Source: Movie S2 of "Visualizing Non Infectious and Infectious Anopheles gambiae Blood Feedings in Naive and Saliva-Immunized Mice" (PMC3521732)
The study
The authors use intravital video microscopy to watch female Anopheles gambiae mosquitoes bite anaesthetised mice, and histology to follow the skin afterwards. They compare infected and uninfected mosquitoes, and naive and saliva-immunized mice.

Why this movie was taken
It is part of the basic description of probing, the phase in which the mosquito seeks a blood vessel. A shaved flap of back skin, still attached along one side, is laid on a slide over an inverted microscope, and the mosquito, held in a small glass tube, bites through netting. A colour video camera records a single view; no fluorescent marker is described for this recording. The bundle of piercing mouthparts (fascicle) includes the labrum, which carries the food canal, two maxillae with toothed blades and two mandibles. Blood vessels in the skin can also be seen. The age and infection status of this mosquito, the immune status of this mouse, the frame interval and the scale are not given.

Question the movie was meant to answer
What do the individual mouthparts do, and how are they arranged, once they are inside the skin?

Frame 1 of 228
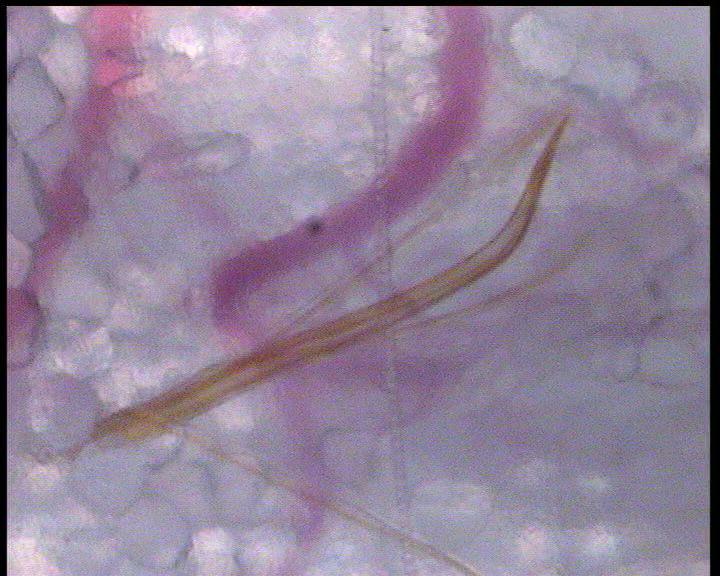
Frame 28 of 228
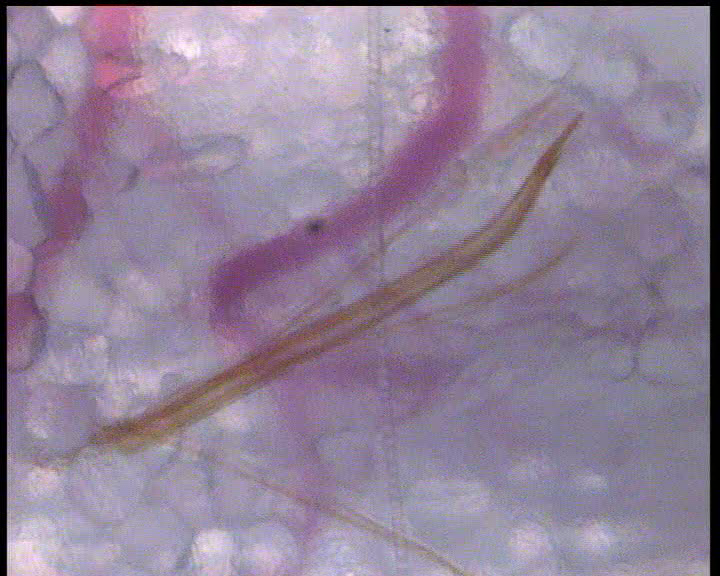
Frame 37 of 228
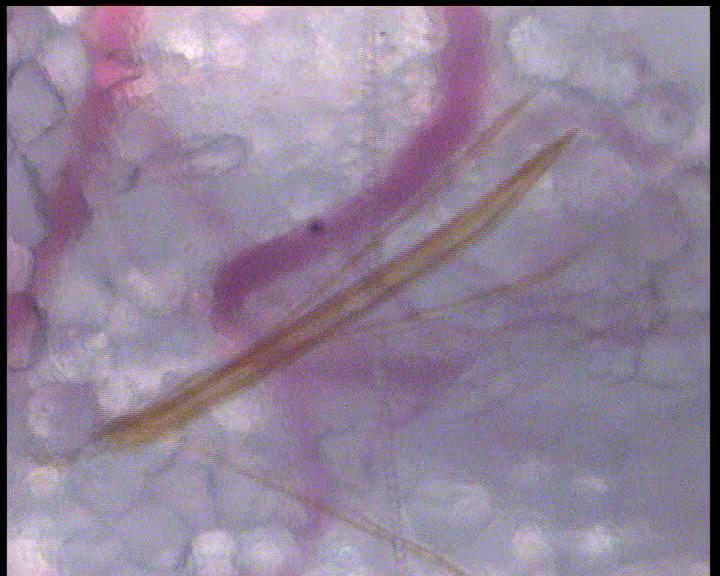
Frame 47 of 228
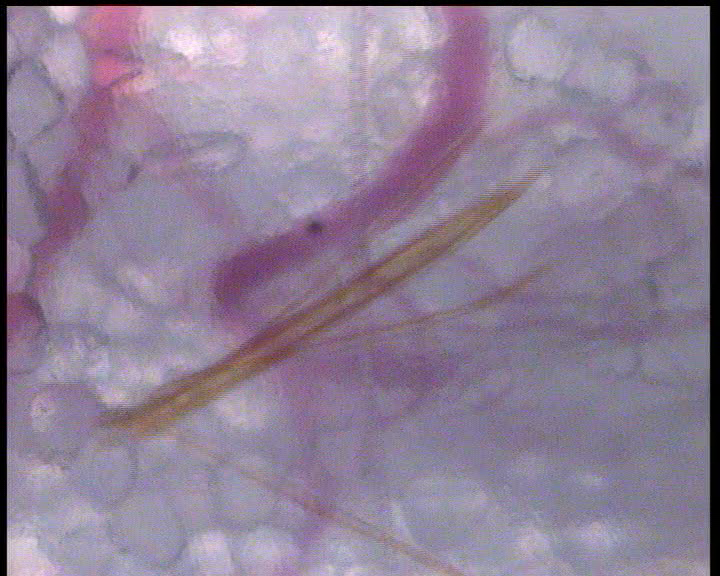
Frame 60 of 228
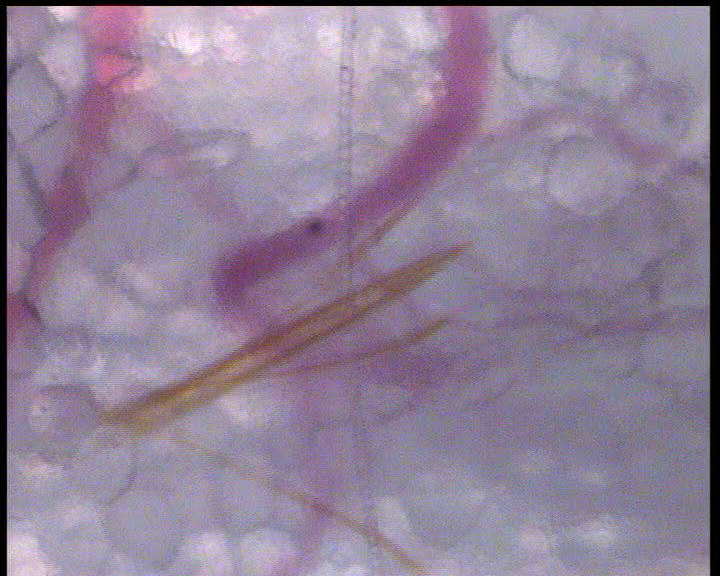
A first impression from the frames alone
One stylet travels a separate, widely divergent path yet strokes in rhythm with the bundle. Frames: from frame 1 a thin strand runs far from the shaft in a very different direction. From about 65 to 135 its free end comes into view and draws back to the common base. Established knowledge: the stylets are normally depicted as a closed bundle inside skin. Inference: one stylet, perhaps a maxilla, can leave the bundle at entry and penetrate by itself over a length comparable to the shaft. That could anchor, sample a second direction or simply be a mis-threaded stylet. It raises the question of how the bundle closes again for the next thrust.

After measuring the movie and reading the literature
A splayed mosquito mouthpart strokes on its own
In one filmed withdrawal from mouse skin, a fine mosquito mouthpart lying about 55 degrees off the main bundle kept sliding in and out about every three video frames, at the same rate as a second separated part but out of step with it.

First, the limits: this is one strand in one withdrawal. In the one other movie where I could test stroking of a separated part (S4), it did not exceed chance. Whether muscles drive the strand cannot be tested here.

A mosquito bites with a bundle of fine blades around a drinking tube. The first reader saw one strand far from the bundle yet moving in time with it. Both parts hold, the second only for frames 67-132.

The strand is brown like the bundle, leaves it near the entry point and diverges by about 57 degrees in projection. Until about frame 55 it runs out of the picture, so it is at least 370 pixels long against about 530 for the shaft. At frame 69 the two measure 262 and 268 pixels, and both are gone into the entry site by about frame 143. A colourless fibre in the same field stays behind, which argues against host hair.

During withdrawal the strand's visible length rises and falls every 2.9 frames or so, and so does a second free strand beside the shaft, each by about 20 pixels and more than in any of 300 shuffled series; tissue jitter at that rate is at most 0.03 pixel. The two are offset by 66-112 degrees in 5 of 5 separate windows. The bundle's own tip moves at the same rate by only 6 pixels, with a less steady offset, and its base and angle show no such peak. So the fascicle is not simply shaking as one body. The best reading is that separated stylets are still driven individually; passive lag in the tissue remains possible.

The rate is not absolute. With under three frames per cycle and no time difference between alternate video lines, true frequency and stroke order may be aliased. In frames 1-66 no common rhythm is resolved.

Separation itself is not new. The authors report it for this movie, and rapid motion of a separated maxilla in Movie S1; Figure 1C-D shows splayed parts, and splaying recurs in 2 of 4 other movies. Alternating maxilla thrusts are an established model of insertion. The premise that the bundle stays closed in skin was already contradicted by the source.

What I did not find in print is the measured offset between two free strands during withdrawal. That they are maxillae is inferred, as no teeth are resolved. Anchoring and sampling are untested, and a mis-threaded or damaged mosquito is not excluded. High-speed recording of many withdrawals, tracking each stylet, would settle rate, order and generality.

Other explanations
1. Passive dragging by a shared motion of the fascicle. For: common frequency and base; elastic or frictional lag could create an offset. Against: offset in 5 of 5 windows, strand amplitude over three times that of the bundle tip, and no peak in the bundle base. About 0.2; a test of the drive itself cannot be run on this movie.
2. Host hair or fibre. For: thin; a long fibre is in the field. Against: that fibre is colourless, crosses the field and stays, whereas the strand is brown with a free tip and leaves with the bundle. About 0.02.
3. A mandible or the hypopharynx rather than a maxilla. For: the authors name two free mandibles. Against: nothing decisive. About 0.35.
4. Imaging artefact. Against: uniform frame differences, background shift at most 0.03 px, alternation visible by eye. Aliasing changes the apparent rate and order, not the existence of the motion. About 0.02.
5. Splay caused by the flap or a damaged mosquito: not excluded. The authors' ear control concerned probing of vessel-free areas, not splay.

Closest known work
PMC3521732 (opened; nearest): same movie; reports the separation and, in Movie S1, rapid motion of a separated maxilla. Left as new: rate, amplitude and the offset between two free strands, and that it happens during withdrawal.
PMC7376018 (opened by keyword passages): summarises alternate left and right maxilla thrusts with smaller labrum recoil; same kind of motion, but for insertion with the parts side by side.
PMC13568499 (opened by keyword passages): sand fly mouthparts and salivation in skin; different insect; the passages give salivation rates, not separate stylet strokes.
PMC4549640 (title and opening only): sensory hairs on the mosquito stylet.
The older Gordon and Lumsden work is known here only through the source paper.

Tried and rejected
Automatic strand-tip detection failed on scattered frames between 28 and 50. Zero-lag correlation of strand and side strand (r 0.12, permutation p 0.83) does not show antiphase; the relation is an offset. Splitting video lines to double time resolution failed, as both sets have equal phase. Frames 1-66 and the upper-left strand gave no clear rhythm. The S4 prong did not beat its shuffle null (48.4 vs 55.0; 95th percentile 48.7), although the S4 bundle-tip box did (113 vs 89.7 at 0.178 cycle/frame), which is whole-fascicle movement. A fixed bundle offset across the withdrawal was dropped: R only 0.66, and the last window departs. Literature searches found no measurement of splayed stylet stroking, but older work is poorly covered.

